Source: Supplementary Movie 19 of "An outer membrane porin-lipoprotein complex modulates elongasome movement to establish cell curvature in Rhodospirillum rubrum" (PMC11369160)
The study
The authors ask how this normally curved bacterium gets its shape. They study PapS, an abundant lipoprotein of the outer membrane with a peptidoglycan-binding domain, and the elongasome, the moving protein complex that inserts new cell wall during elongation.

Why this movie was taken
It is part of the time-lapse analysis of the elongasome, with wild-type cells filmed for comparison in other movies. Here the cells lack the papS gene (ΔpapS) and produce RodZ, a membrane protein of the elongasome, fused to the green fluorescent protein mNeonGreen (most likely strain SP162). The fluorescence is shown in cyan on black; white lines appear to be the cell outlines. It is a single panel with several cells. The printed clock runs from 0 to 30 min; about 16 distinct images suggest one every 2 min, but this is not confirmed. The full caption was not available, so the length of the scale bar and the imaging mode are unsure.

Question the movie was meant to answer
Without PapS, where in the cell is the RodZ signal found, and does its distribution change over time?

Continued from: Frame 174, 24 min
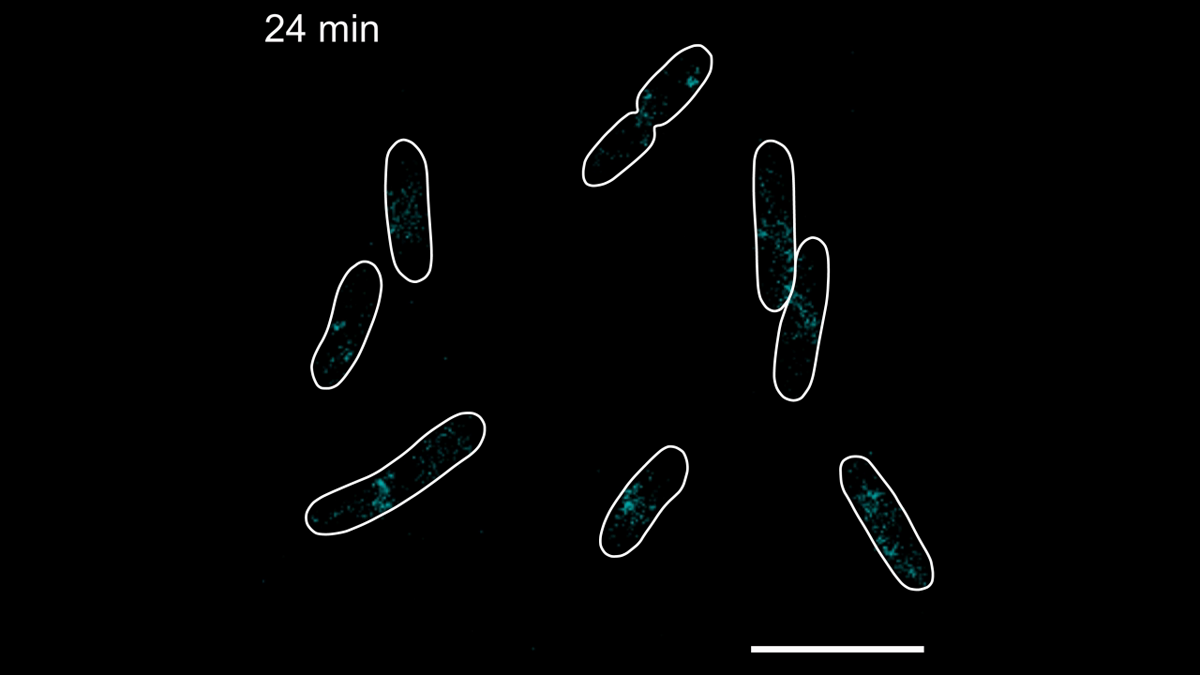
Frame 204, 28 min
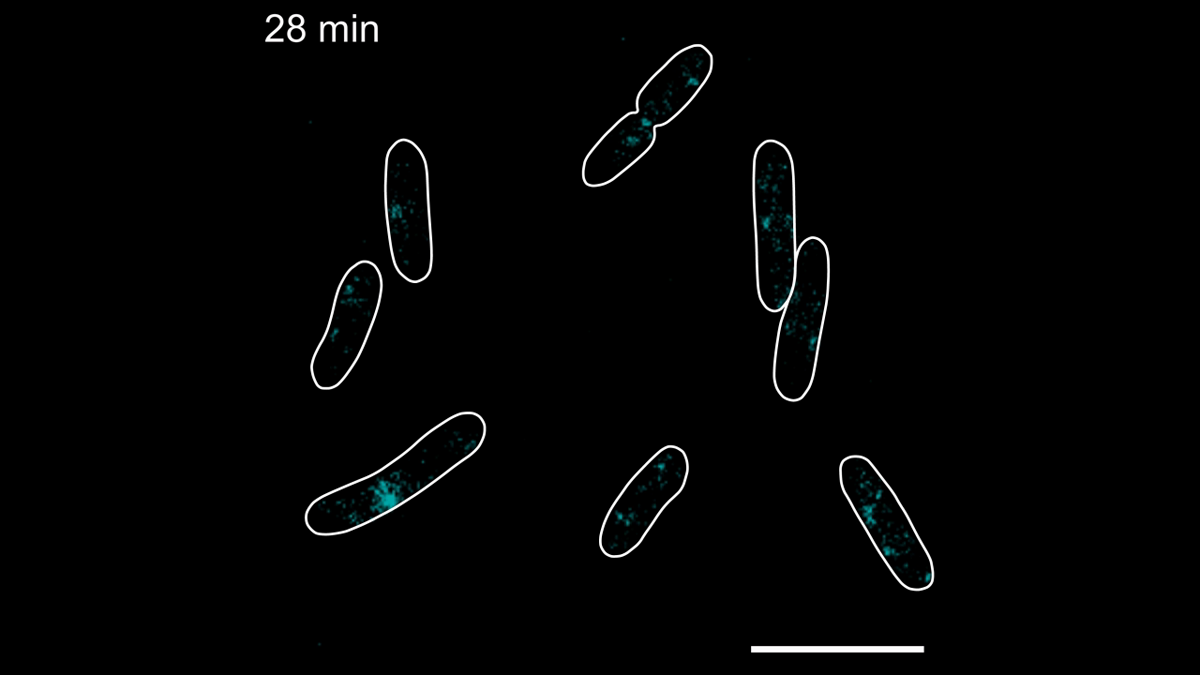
RodZ changes flank in the long cell without leaving its preferred zone. The strip across the width gathers on the inner side by 26 min. By 28 min an intense cluster sits near the outer flank at about the same level, with looser signal reaching toward the inner side. Assemblies circling within this zone, or local loss and reassembly, could both produce the switch. Whatever marks the zone therefore seems to fix its position along the cell rather than its side. Signal in the zone roughly doubles from 24 to 28 min while the sparse rest of the cell barely changes, so these images do not show the zone drawing down RodZ elsewhere.

The short cell disperses its outer cluster into a looser mid-region patch, then two small separated foci. The bent cell keeps its inner focus, sharper at 26 min and then weaker, and by 28 min most of its signal has left the middle for a patch nearer one end. The straight cell again carries two patches along one flank, as at 6 and 16 min; its lean toward that flank has weakened at times but never clearly reversed, so one cell can hold its own bias even though no side is shared.

In the dividing cell, RodZ gathers beside and then within the constriction, while its focus near a far pole weakens at 26 min and partly recovers by 28 min.

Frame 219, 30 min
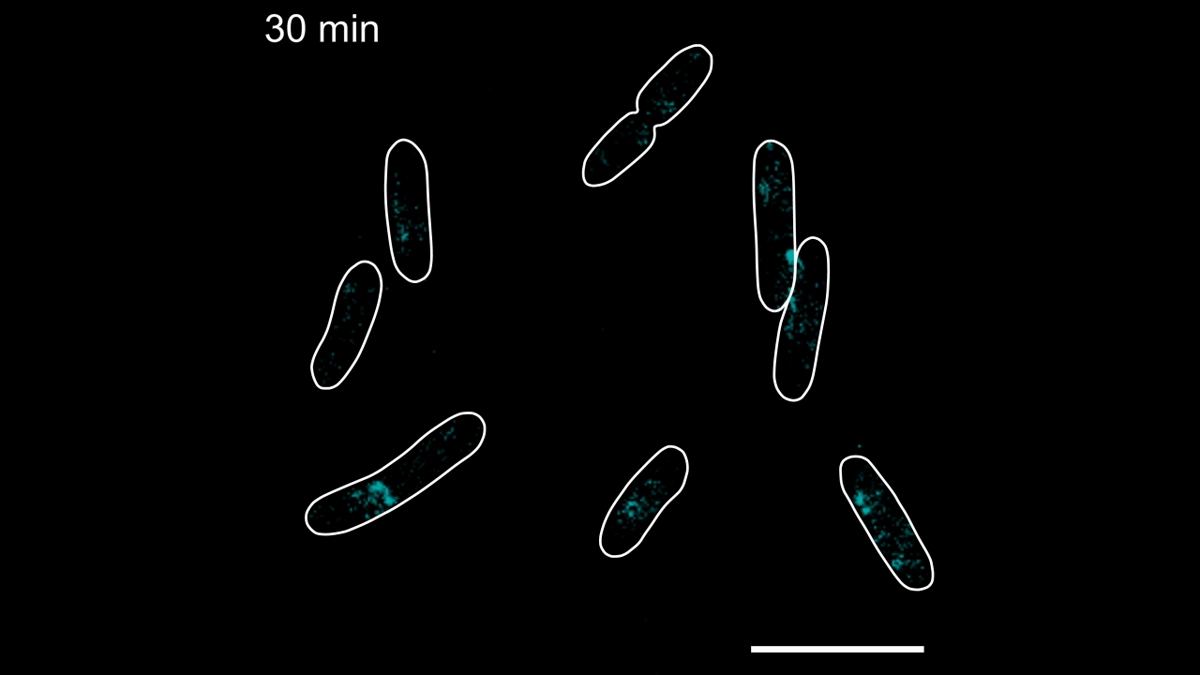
RodZ is still dispersing from some sites and condensing at others, so its distribution stays dynamic to the end without PapS. The upper touching cell loses its mid-region focus and builds an intense cluster on the contact-side flank, plus a patch on the opposite flank nearer its far end. Its neighbour loses a flank focus as signal collects near the contact. The end beside the neighbour has leaned to the contact side in every image, so contact may favour recruitment even if it does not hold single clusters, although overlapping signal blurs which cell some of it belongs to.

The long cell's cluster spreads back across its width toward the inner side at nearly the same level, reinforcing a preferred zone without a fixed flank. That zone now holds about 80% of the cell's signal, against 40% at the start. The bent cell's inner focus disperses, and the short cell's two foci give way to one mid-region patch. The straight cell keeps two same-flank patches, now farther apart. The dividing cell loses its constriction and far-pole foci.

Overall, RodZ shows no side shared between cells, though the straight cell has held one flank of its own; whether PapS normally imposes a shared side requires the wild-type comparison.

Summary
In well-studied rods, RodZ links cytoplasmic MreB filaments to the enzymes that insert peptidoglycan, so its position indicates where elongation complexes gather. More insertion along one flank would lengthen that side and bend the cell. PapS, spanning from the outer membrane to the wall, could restrain where this happens.

Without PapS, the cells are straight or slightly bent, and RodZ starts spread along their bodies, with many poles sparse (0 min). Clusters then form, disperse or appear on the other flank from one image to the next. By 6 min several cells carry RodZ on both flanks at one level. Such zones outlast their clusters: the long cell returns to one off-centre zone, and the faintest, short and bent cells to one near the middle, in most images, although the bent cell leaves its zone at 28 min. The upper touching cell's belt lasts only from about 8 to 14 min. The bent and short cells switch sides in opposite directions at 20–24 min. The dividing cell recruits RodZ to its constriction intermittently. Assemblies probably exchange RodZ with a spread pool, although circumferential movement could also contribute.

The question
RodZ lies in patches along the cell body and on either flank, often on both, and its distribution changes throughout. Apart from each cell's recurring zones, one image barely predicts the next. No flank is shared between cells: averaged over time, the three bent cells show only a weak lean, two outward and one inward. The straight cell, however, leans to the same flank in all 16 images.

The paper's Supplementary Movie 17 films six strongly curved cells on the same clock, probably the wild type, though its caption was not available. There the signal leans to the outer flank in every cell and image. This fits PapS normally keeping RodZ on the outer curve, but loss of curvature itself could also contribute.

Eight cells, sparse signal and a total that falls by about half limit conclusions about small foci. In *E. coli*, elongasome parts move at 10–40 nm/s (PMC7089770), or 1–5 µm in 2 min, so movement and reassembly cannot be separated. The fixed outlines cannot link RodZ position to growth or bending.

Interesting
1. The long cell recruits RodZ to one off-centre zone, about 40% of its length from the nearer pole, from 0 to 30 min. The zone's share of the cell's signal rises from about 40% to 80%, largely because the rest fades. A local wall or membrane feature, or an asymmetric future division site, could mark it. I am confident in the persistence, not the cause. Co-imaging FtsZ and a fluorescent D-amino acid, then following the cell to division, would test this.

2. The upper touching cell's end beside its neighbour is enriched on the contact side in every image, most strongly at 22 and 30 min, while its far end leans the other way. Contact might alter wall stress or curvature and favour recruitment. I am confident in the lean but not the cause, since this is one pair with overlapping signal. Many touching and isolated cells, or cells pressed in microchambers, could be compared.

3. The straight cell keeps about three quarters of its flank signal on one side throughout, with distinct patches at 6, 16 and 28–30 min and a weaker lean at 20–22 min. It may retain a bias of its own without PapS, or its rotational position may expose one. Confidence is good for the lean and low for its cause. Three-dimensional tracking against randomised flank positions, in wild type and ΔpapS, would distinguish these.

